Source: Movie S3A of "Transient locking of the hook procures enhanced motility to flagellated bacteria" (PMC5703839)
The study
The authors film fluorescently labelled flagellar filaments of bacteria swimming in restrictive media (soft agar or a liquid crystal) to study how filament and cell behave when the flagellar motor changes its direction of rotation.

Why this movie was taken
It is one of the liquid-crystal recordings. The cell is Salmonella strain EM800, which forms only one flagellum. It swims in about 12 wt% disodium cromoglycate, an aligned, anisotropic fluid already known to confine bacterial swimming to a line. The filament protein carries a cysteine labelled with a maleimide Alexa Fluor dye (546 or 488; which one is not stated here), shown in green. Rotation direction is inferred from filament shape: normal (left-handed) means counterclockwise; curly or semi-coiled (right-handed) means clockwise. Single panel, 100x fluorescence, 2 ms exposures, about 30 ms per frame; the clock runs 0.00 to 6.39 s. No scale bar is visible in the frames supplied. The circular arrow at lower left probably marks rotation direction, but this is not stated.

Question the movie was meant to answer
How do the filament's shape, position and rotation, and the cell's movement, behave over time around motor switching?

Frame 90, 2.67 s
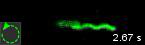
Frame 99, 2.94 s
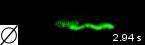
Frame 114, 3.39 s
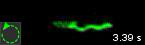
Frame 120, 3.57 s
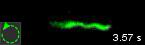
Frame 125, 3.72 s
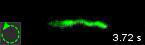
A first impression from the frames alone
Proximal filament forms an enlarged bow or loop while the distal helix stays normal-like. Seen: at 3.09 and 3.27 s the bright base bulges to one side of the body and overlaps more of it. At 3.09 s there is a darker gap between this arc and the body signal, and the distal waves remain long and shallow. By 3.39 s a normal-like wave leaves the body again. Inference: the length lost by the drawn-in tip must be taken up near the base. It could be held by buckling of the hook and proximal filament, or by a short segment switched to a wider right-handed form. Established: motor torque enters at the base, so clockwise-driven repacking would be expected to begin there. A partial, reversed transformation, or the first step of folding around the body, would explain both the loop and the unchanged distal wave. This alternative weakens the notes' claim that the pause involved no repacking, which rested mainly on the distal shape.

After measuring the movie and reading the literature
Flagellum base swings aside during a brief pause
When this swimming bacterium pauses, the base of its single flagellum bulges out beside the cell while the rest keeps its ordinary shape, an incomplete reversal that the authors already show and attribute to a briefly stiffened hook.

This movie cannot show three things that matter for the mechanism: which way the motor turns, the handedness of the flagellum's base, or whether the hook locks. What follows is one cell and one pause, with four other movies for comparison.

A Salmonella cell with one flagellum swims in a liquid crystal, pauses, then continues the same way. The first reader saw the base bulge beside the cell while the outer waves looked ordinary, and suggested buckling or local repacking.

The bulge is real. In frames 102-111 the signal near the base is 11.5 px high, against 8.2-8.5 px in neighbouring runs, and front-to-tip distance drops from 57 to 50 px before recovering; no other 5-frame stretch averages below 55.2 px. The filament is nearly still. The outer wave keeps roughly its normal pitch and amplitude. The tracer does register the collapse in amplitude when the S2A filament turns curly, so a whole-filament change would show; a short basal one might not.

A basal bend with temporary shortening appears in 3 of 4 other movies. S3B matches closely, although its width rises only from 8.5 to 9.7 px; S3C bows and returns; S2A goes on to full reversal. S4A, the case C movie, shows no transient bulge, but it does shorten, and stays short, once marked curly. Shortening by itself therefore does not rule out repacking.

Several measurements do not help the preferred reading. The arc's radius and amplitude overlap those of normal waves. The dark gap is faint at 3.09 s and clear only in frame 112. Contour conservation cannot be decided: the loss of bright span varies from 1.8 to 5.4 px with threshold. The base edge moves forward at every threshold, so part of the tip's retraction may be the filament drawn alongside the body; the first reader's slack argument is neither shown nor refuted.

The best geometric reading is an incomplete reversal: the base swings part-way beside the body and returns, with the bend leaving tipward as a wave. Locked hook or passive buckling is not separated here; a published model buckles and wraps without locking.

The source paper already reports this. Figure 6 B3 shows this pause from this movie, Figure 5 draws it, and the text counts 14 such cases in 146 switches. It also discusses and rejects repacking as the cause. What remains is a caution: a normal distal wave does not prove that the hidden base never changed form.

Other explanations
1. Short right-handed segment at the base: about 10-15%. For: torque enters at the base; the paper describes base-first transformation in case C and between A3 and A4; S4A shows that repacking shortens a filament. Against: distal wave unchanged, arc radius close to normal, no travelling junction seen by eye, shortening fully reverses. In Fig. S4 the semi-coiled points are open symbols (agar), with none filled for liquid crystal, which makes a wide semi-coiled segment less likely here. Not excluded: a segment hidden in the body glow.
2. Passive buckling of hook or proximal filament as the cause of the same geometry: undecided. For: a model without hook locking gives buckling and wrapping above a clockwise torque threshold (PMC9021275). Against: the filament is nearly still, so should make little thrust.
3. First step of folding round the body: not a separate geometry; S2A begins with a bend of this kind and completes it.
4. Artefact: under 5%. Width and length change together for about 12 frames and reverse, and similar changes occur in S3B and S3C. Compression and body glow do limit the gap and base-edge measurements.

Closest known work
Nearest: PMC5703839 (source paper, opened). Same movie, same pause, same geometry, with the repacking alternative already discussed. Left as new: nothing biological; only our pixel measurements and the caution about a hidden short segment.
PMC9021275 (opened, passages): model of a polar flagellum with a flexible hook that buckles and wraps above a clockwise torque threshold. Similar basal bending; different bacteria, no incomplete event in liquid crystal in the passages read.
PMC7326100 (opened, passages): E. coli filaments roll from one end of the body to the other in normal form. Same: displacement without repacking; differs: several filaments, no motor switch.
Kuhn et al. 2017 on polymorphic instability (cited by the source paper, not returned by search, not opened): a lead only.

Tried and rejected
Contour or bright-span conservation: threshold-dependent (span loss 1.8-5.4 px), so dropped as evidence. Proximal amplitude (3.3±0.3 px; runs 0.6-5.8 px) and body-axis offset: within run range. Circle fits: overlap with run waves. Shortening alone as a discriminator: S4A shortens too. Width in S3B: small rise only, 8.5 to 9.7 px. Curly pitch in S2A: not read cleanly. First tip traces contaminated by the clock digits (tip column for S2A), redone in checks. Duplicate frames: none.

